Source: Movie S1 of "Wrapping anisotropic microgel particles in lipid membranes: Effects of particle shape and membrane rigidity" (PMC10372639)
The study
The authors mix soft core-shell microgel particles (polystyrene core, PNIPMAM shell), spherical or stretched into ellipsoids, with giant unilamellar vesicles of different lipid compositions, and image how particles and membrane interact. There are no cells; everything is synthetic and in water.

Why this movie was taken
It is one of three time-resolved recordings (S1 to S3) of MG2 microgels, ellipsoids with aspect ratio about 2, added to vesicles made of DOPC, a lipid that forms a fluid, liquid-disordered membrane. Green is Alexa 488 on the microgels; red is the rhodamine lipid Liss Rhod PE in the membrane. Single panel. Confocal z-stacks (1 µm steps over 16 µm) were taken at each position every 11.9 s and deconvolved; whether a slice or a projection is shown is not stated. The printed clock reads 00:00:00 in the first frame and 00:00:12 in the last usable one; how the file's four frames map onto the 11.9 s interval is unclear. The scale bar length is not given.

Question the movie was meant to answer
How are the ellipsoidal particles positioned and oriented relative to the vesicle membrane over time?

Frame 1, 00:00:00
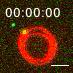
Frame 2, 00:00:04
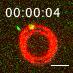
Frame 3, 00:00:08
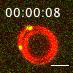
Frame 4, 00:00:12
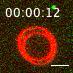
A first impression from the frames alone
The thick, split membrane band may be a few stacked z-planes of one thin membrane, not extra lamellae. Seen: the rhodamine band fills roughly the outer two fifths of the vesicle radius. It has a sharp outer edge and a dark lumen, and it breaks into concentric arcs beside the first spot and more faintly on the opposite side. The positions of the arcs change between frames. Inference: projecting only part of a curved vesicle at 1 µm steps would give a filled annulus, with arcs where planes are spaced or the vesicle moved during the stack. A dark lumen would remain if the caps lay outside the 16 µm range. This differs from the earlier idea of a second mobile lamella. It would mean that spots within the band need not sit on the equator and that overlap does not prove contact. A nested or multilamellar vesicle remains possible.

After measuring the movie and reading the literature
Thick membrane is probably a vesicle inside another
The thick, split red band around this one artificial vesicle fits a second, smaller vesicle inside the first better than several focal planes of one thin membrane stacked into a picture, but only the raw images could prove it.

The decisive test, single raw slices, cannot be run: only four small rendered frames of one vesicle exist here. Within that limit, the reader's observation is confirmed and the proposed explanation is not supported, though not excluded.

In 4 of 4 frames the rhodamine band is 2.2-2.4 µm wide, about two fifths of the radius, with a dark lumen; in 7 of 7 frames of Movies S2 and S3 it is 1.25-1.5 µm wide and single. The scale comes from Fig. S6.

The outer diameter is about 10 µm and the scan covered 16 µm and the vesicle height, so the caps were not outside the range, and a full projection would fill the lumen. A projection of selected planes can draw a band this wide. It would have to be used for S1 but not for the others. A direct check on S2 favours one equatorial slice in 4 of 4 frames, narrowly in one; the S3 fits failed and say nothing. The figure caption says 2D confocal images.

Two rings, each about as bright and sharp as the one membrane in S2/S3, fit better. Their radii are 4.97 and 3.82 µm. The joint fit gives rms 22.54 against 23.19 for the best projection, five planes with drift. Two rings win 3 of 4 frames; frame 3 marginally prefers five planes. Synthetic two-shell, two-, three- and six-plane data were fitted better by their own model. The real margin is well below the simulated two-shell margin, so the model is incomplete.

The inner ring appears to shift by about 0.4 µm, beyond static noise. I do not use this as proof of a loose vesicle: drifted six-plane data also produce apparent shifts, about half to two thirds as large in x. The fitted gap is 0.7-1.8 µm around the vesicle. That the inner ring is a closed, free vesicle is inference.

The reader worried that spots in the band might lie off the membrane. All 4 band-associated spot detections (2 sites in frame 3) lie within 0.15 µm of the fitted outer ring in the image plane and about 1.3-1.55 µm outside the inner one. This fits adsorption to the outer membrane but does not prove contact.

Nested vesicles are ordinary. The paper shows internal membranes in Figs 2C, 2H, 4A, S7A, S8C and S9B,C, S9B with the same lipid, particle and temperature. A review names such vesicles as known. The paper pictures this vesicle without comment in the passages read. The conclusion applies to this one vesicle; interest is low.

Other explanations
(1) Partial maximum projection, the reader's idea: about 13%. For: K3-K6 geometries give 1.9-2.3 µm bands with dark centres; rms within 0.65-1.4 of two shells; frame 3 is tied or slightly better with five planes; drift can mimic much of the inner-ring motion. Against: 3 of 4 frames, and a selected z-range plus lateral drift per frame. Equal treatment of S2/S3 would thicken their rings too: one equatorial slice gave the lower rms in 4 of 4 S2 frames, though in frame 4 only 20.8 against 21.2 and with radius and drift free; the 3 S3 projection fits failed to converge (rms 60-65) and are not evidence. Fig. S6 says 2D CLSM, which does not strictly exclude projection. (2) Full 16 µm projection: about 1%. Simulated centre is 0.50-0.98 of peak; the lumen is dark, and Methods say the range covered the vesicles. (3) One off-equator slice: about 3%; joint rms 27.1, one peak only. (4) Thick multilamellar wall with deconvolution ringing: about 5%; filled band rms 25.9-29.0, but ringing itself was not modelled.

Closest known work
Nearest: PMC10372639 (source, opened). Same: this vesicle (Fig. S6A) and other nested vesicles, notably Figs 2H and 4A. Different: the band is not described in the passages read. PMC8622294 (opened, passages): review stating that multilamellar vesicles (concentric bilayers) and oligolamellar vesicles (containing smaller ones) can also be created; same class, no microgels. PMC4021875 (opened, passages): vesicles with inner vesicles made by micromanipulation; same architecture, different origin and lipid. PMC12636076 (opened, one passage): engulfed vesicles with brighter overlapping membrane; adhesion-driven contact, whereas here the fitted gap stays open. Left as new: only that this particular movie vesicle is probably nested.

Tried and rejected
Single ring, filled band, off-equator slice, maximum projections of 2-7 planes (drift and start plane free; axial blur free or at least the lateral blur) and a 3-plane sum: all worse jointly. Rejected as evidence: the moving inner centre, since drifted six-plane data also give it; background statistics (S1 red 6-11 levels higher, SD and skew similar); S3 projection fits (no convergence). The two-ring model on S2/S3 mostly gave degenerate rings, but S3 frame 3 gave a separate weak inner ring (amplitude 19 against 158, rms gain 0.1) and S3 frame 2 converged worse than one ring (26.5 against 21.9). A check timed out and was rerun as; the one-slice fit to S1 frame 2 in a check (40.7) is another poor convergence.

